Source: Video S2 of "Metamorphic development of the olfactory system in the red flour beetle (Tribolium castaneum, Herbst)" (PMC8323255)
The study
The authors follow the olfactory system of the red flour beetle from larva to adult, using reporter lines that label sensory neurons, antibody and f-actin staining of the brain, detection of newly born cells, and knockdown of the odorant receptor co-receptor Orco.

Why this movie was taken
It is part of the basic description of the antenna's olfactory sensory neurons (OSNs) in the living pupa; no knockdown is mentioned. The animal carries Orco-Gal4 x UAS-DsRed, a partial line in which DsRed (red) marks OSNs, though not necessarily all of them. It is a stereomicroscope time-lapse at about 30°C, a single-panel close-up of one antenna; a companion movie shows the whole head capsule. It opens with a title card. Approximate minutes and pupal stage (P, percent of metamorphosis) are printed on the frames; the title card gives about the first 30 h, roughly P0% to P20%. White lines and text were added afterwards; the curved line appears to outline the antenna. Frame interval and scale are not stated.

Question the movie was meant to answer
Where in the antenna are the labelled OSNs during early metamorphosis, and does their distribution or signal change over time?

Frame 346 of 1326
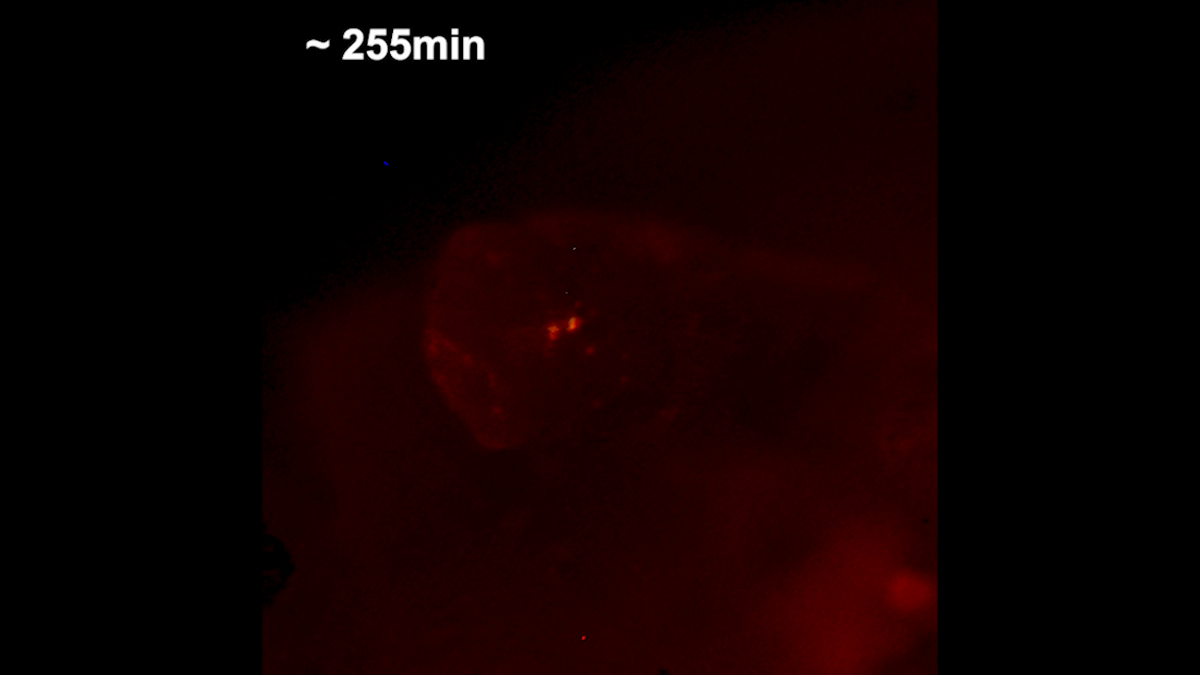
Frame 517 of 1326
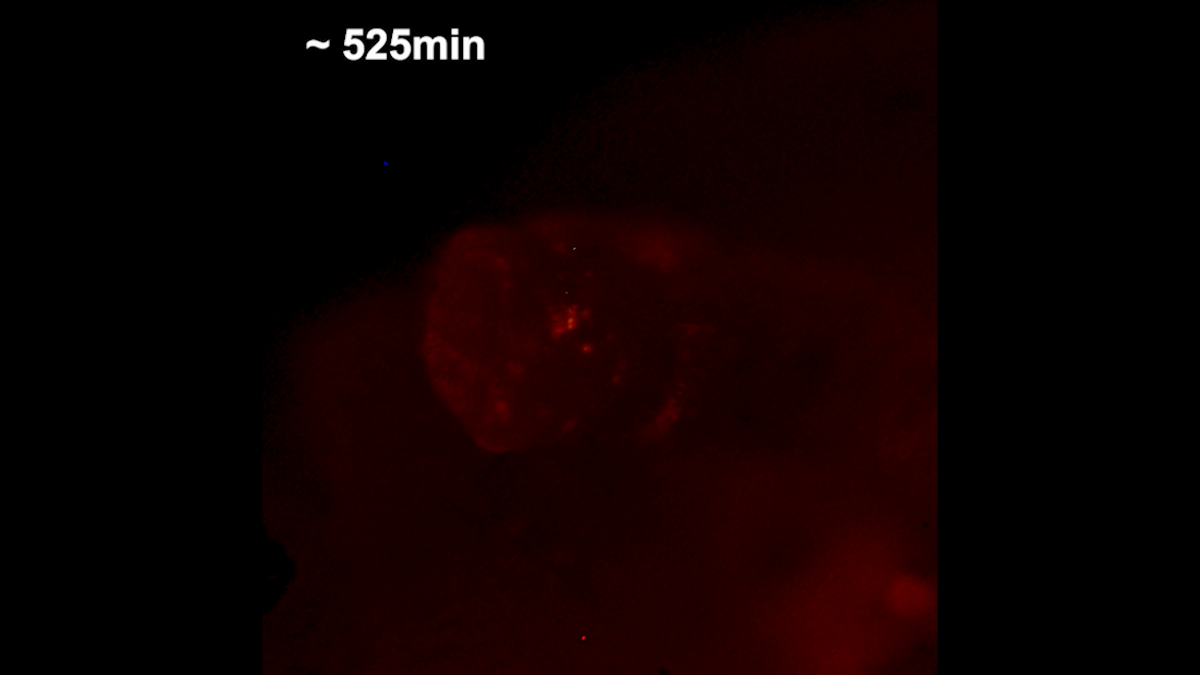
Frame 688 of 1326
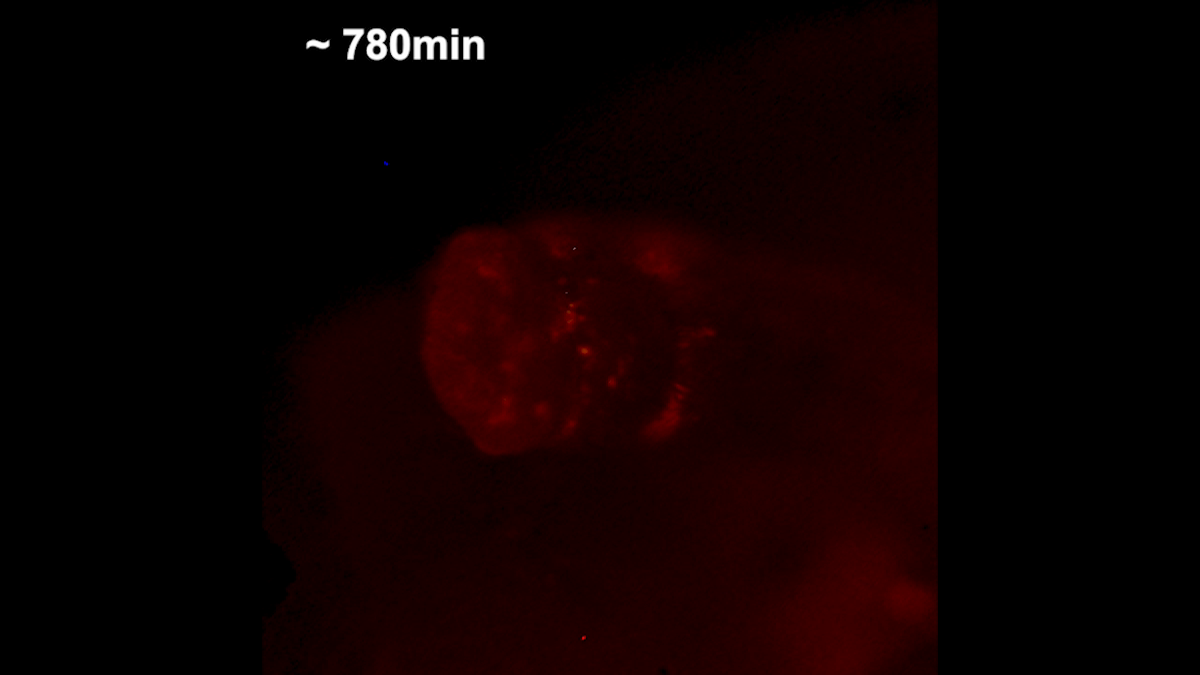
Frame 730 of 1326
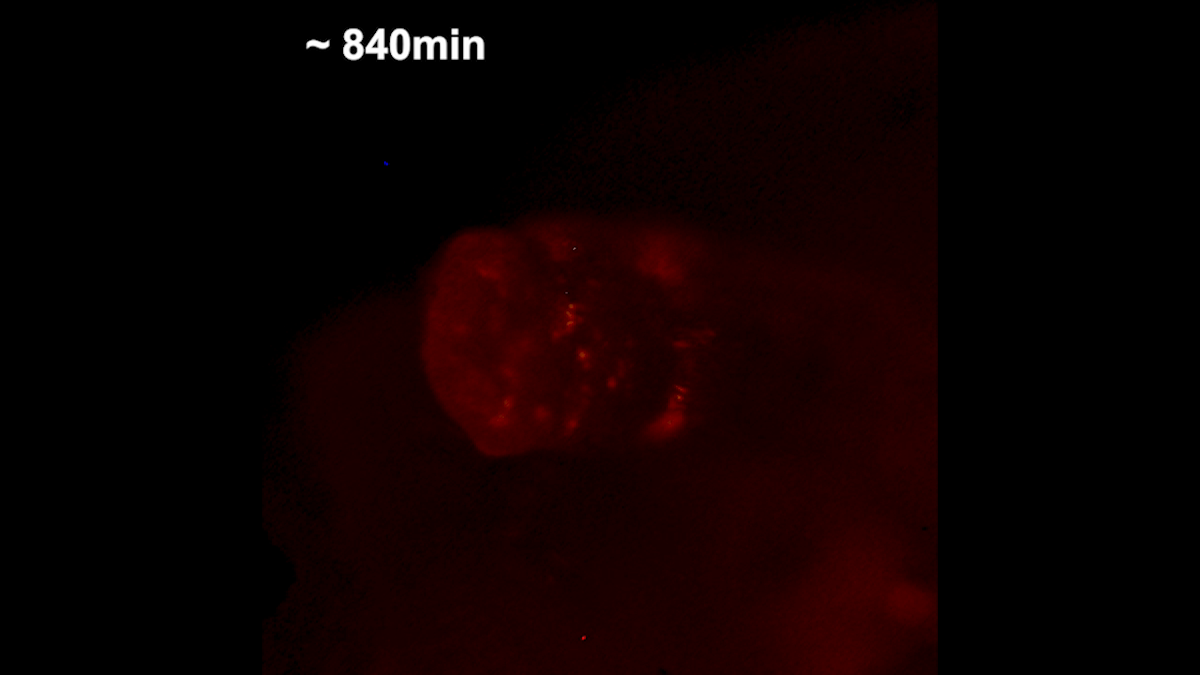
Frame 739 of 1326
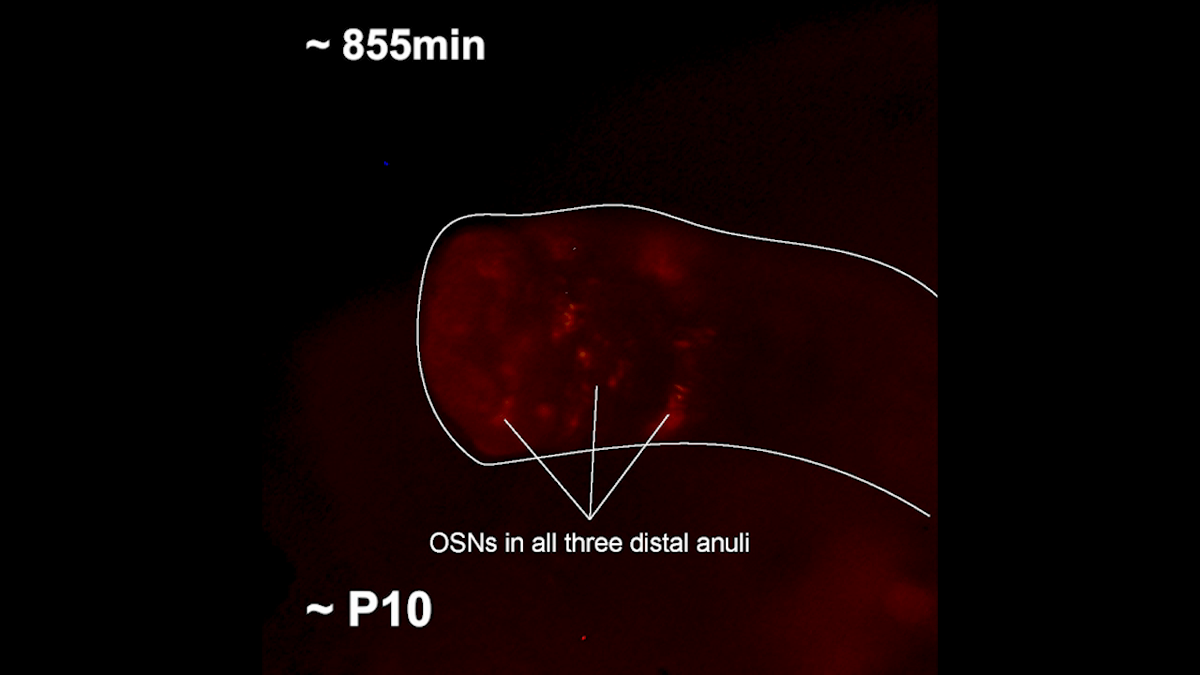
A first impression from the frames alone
The first OSN group dims, then brightens again in a new shape, suggesting a second round of labelling in the same place. Seen: by ~360 min the group has shrunk to a narrow line and a weak patch. By ~420-465 min the same place holds a brighter, two-lobed structure with separate dots, which becomes a short row by ~585 min. The notes compared ~255 with ~525 min and missed this reversal. Inference: new neurons may be switching on the driver beside the first ones, as expected if the first OSNs act as founders or are being replaced. Alternatives are a deeper group coming back into focus or the same cells changing shape. Timing adds interest: the diffuse signal of the terminal annulus also starts to rise around then.

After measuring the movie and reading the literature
First beetle smell neurons reshape; no clear rebrightening
In one beetle pupa's antenna, the first glowing group of smell neurons changes outline about 6.5 to 7.5 hours after pupation, as weak spots around it brighten and its two original bright points keep fading, so the reported dim-then-bright reversal is mainly a change of shape.

What could not be tested comes first: this is one antenna in a single-plane stereomicroscope movie, so whether the added light comes from new cells is untested, and so is any founder or replacement role.

At pupation the antenna carries a small group of Orco-reporter neurons. The first reader saw it dim until about 6 h, then brighten in a new shape. The change of shape is real in 1 of 1 close-up antenna: two lobes with faint satellites become a lobe and a vertical bar between 390 and 435 min. It is not simply the same picture displaced: a shifted and scaled copy leaves 20% of the variance unexplained, against 6% in the preceding interval.

The dim-then-bright reversal is mostly not there. Peak signal keeps falling (129, 120, 104 in three windows), and both original lobes dim. What brightens is around them: all 6 weak spots are brighter after the event, though only 3 are clearly separate from the lobes (1.17 to 1.28x). Against this reading, the summed group signal does rise, by 7% raw and 14% after correcting for falling head autofluorescence, and the corrected sum then holds. With that correction the peak is nearly flat, so some of the fading may be bleaching. But the separate spots gain 25-36% on the same scale, so the group is not singled out.

Movement contributes: the loss in the original lobes equals 38-77% of the gain above, depending on the boundary. General refocus is unlikely, because soma width and edge sharpness hold steady in the window; a local tilt or a cell entering focus is not excluded. The terminal annulus is at its minimum at about 420 min and rises slowly afterwards, so the timing link is loose.

Video S1 does not settle it: the left middle annulus falls 8%, the right rises 10% together with its proximal annulus.

The paper reports retained larval neurons, a growing number of Orco-expressing OSNs from P0% and a possible guidance role. The driver covers only about half of adult Orco neurons, so new reporter is not proof of a new cell. Neither text nor the figures viewed follows the first group hour by hour, and searches found no comparable live record. What remains is a local detail of a process already reported; confocal stacks or photoconversion would be needed to go further.

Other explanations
1. Same cells moving or elongating with no new cell (about 20% as sole cause). For: right lobe peak shifts up about 4-5 px; loss below is 38-77% of the gain above. Against: rigid copy fails (20% unexplained vs 6%), normalised sum rises 14%. Non-rigid movement is not excluded.
2. A deeper cell entering focus, or local rotation (about 20% as contributor). For: single plane, all three separate spots rise together. Against: isolated soma width and edge sharpness steady in the window. Cannot be tested further here.
3. Whole-frame refocus, exposure change or splice (under 5%). Against: head signal falls smoothly, no jump in frame differences.
4. A second wave specific to the founder site, or replacement (about 10%). For: upper area 1.7-2.6x, normalised sum +14%. Against: no peak step, group gain no greater than separate spots, no consistent S1 repeat.
Percentages overlap because mechanisms can combine.

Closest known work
Nearest: PMC8323255 (opened). Same movie; reports retained larval OSNs, rising numbers of Orco-expressing OSNs from P0%, and a guidance proposal. Left as new: only the frame-by-frame reshaping and fading of the first group in one antenna.
PMC5067906 (opened by keyword): made the partial Orco-Gal4 line; in adults only about half of Orco-immunoreactive antennal neurons express the reporter, so appearance of reporter need not mark birth of a cell. No pupal time course found in the passages read.
PMC10043995 (opened by keyword): palpal olfactory system; hits only in the reference list.
PMC7870146, PMC5244397 (search listing only): Drosophila transcriptomics of developing olfactory neurons. Searches 18-20, 26, 27 listed no live record of a first OSN group reshaping in a beetle.

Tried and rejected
Peak reversal: no. Global refocus: unlikely. Rigid shift as sole cause: fails. My first statement that about 70% of the upper gain is redistribution is narrowed: it depends on the boundary (38-77%). My first statement that S1 shows no rise covered only the left antenna; the right rises 10%, not specifically. Multi-Gaussian fit: total amplitude rose from about 465 to about 510 while right plus mid stayed near 200; positions hit bounds, residuals large, not relied on. A check group and soma boxes: misplaced, replaced. The last S1 value in a check includes drawn annotations, ignored.

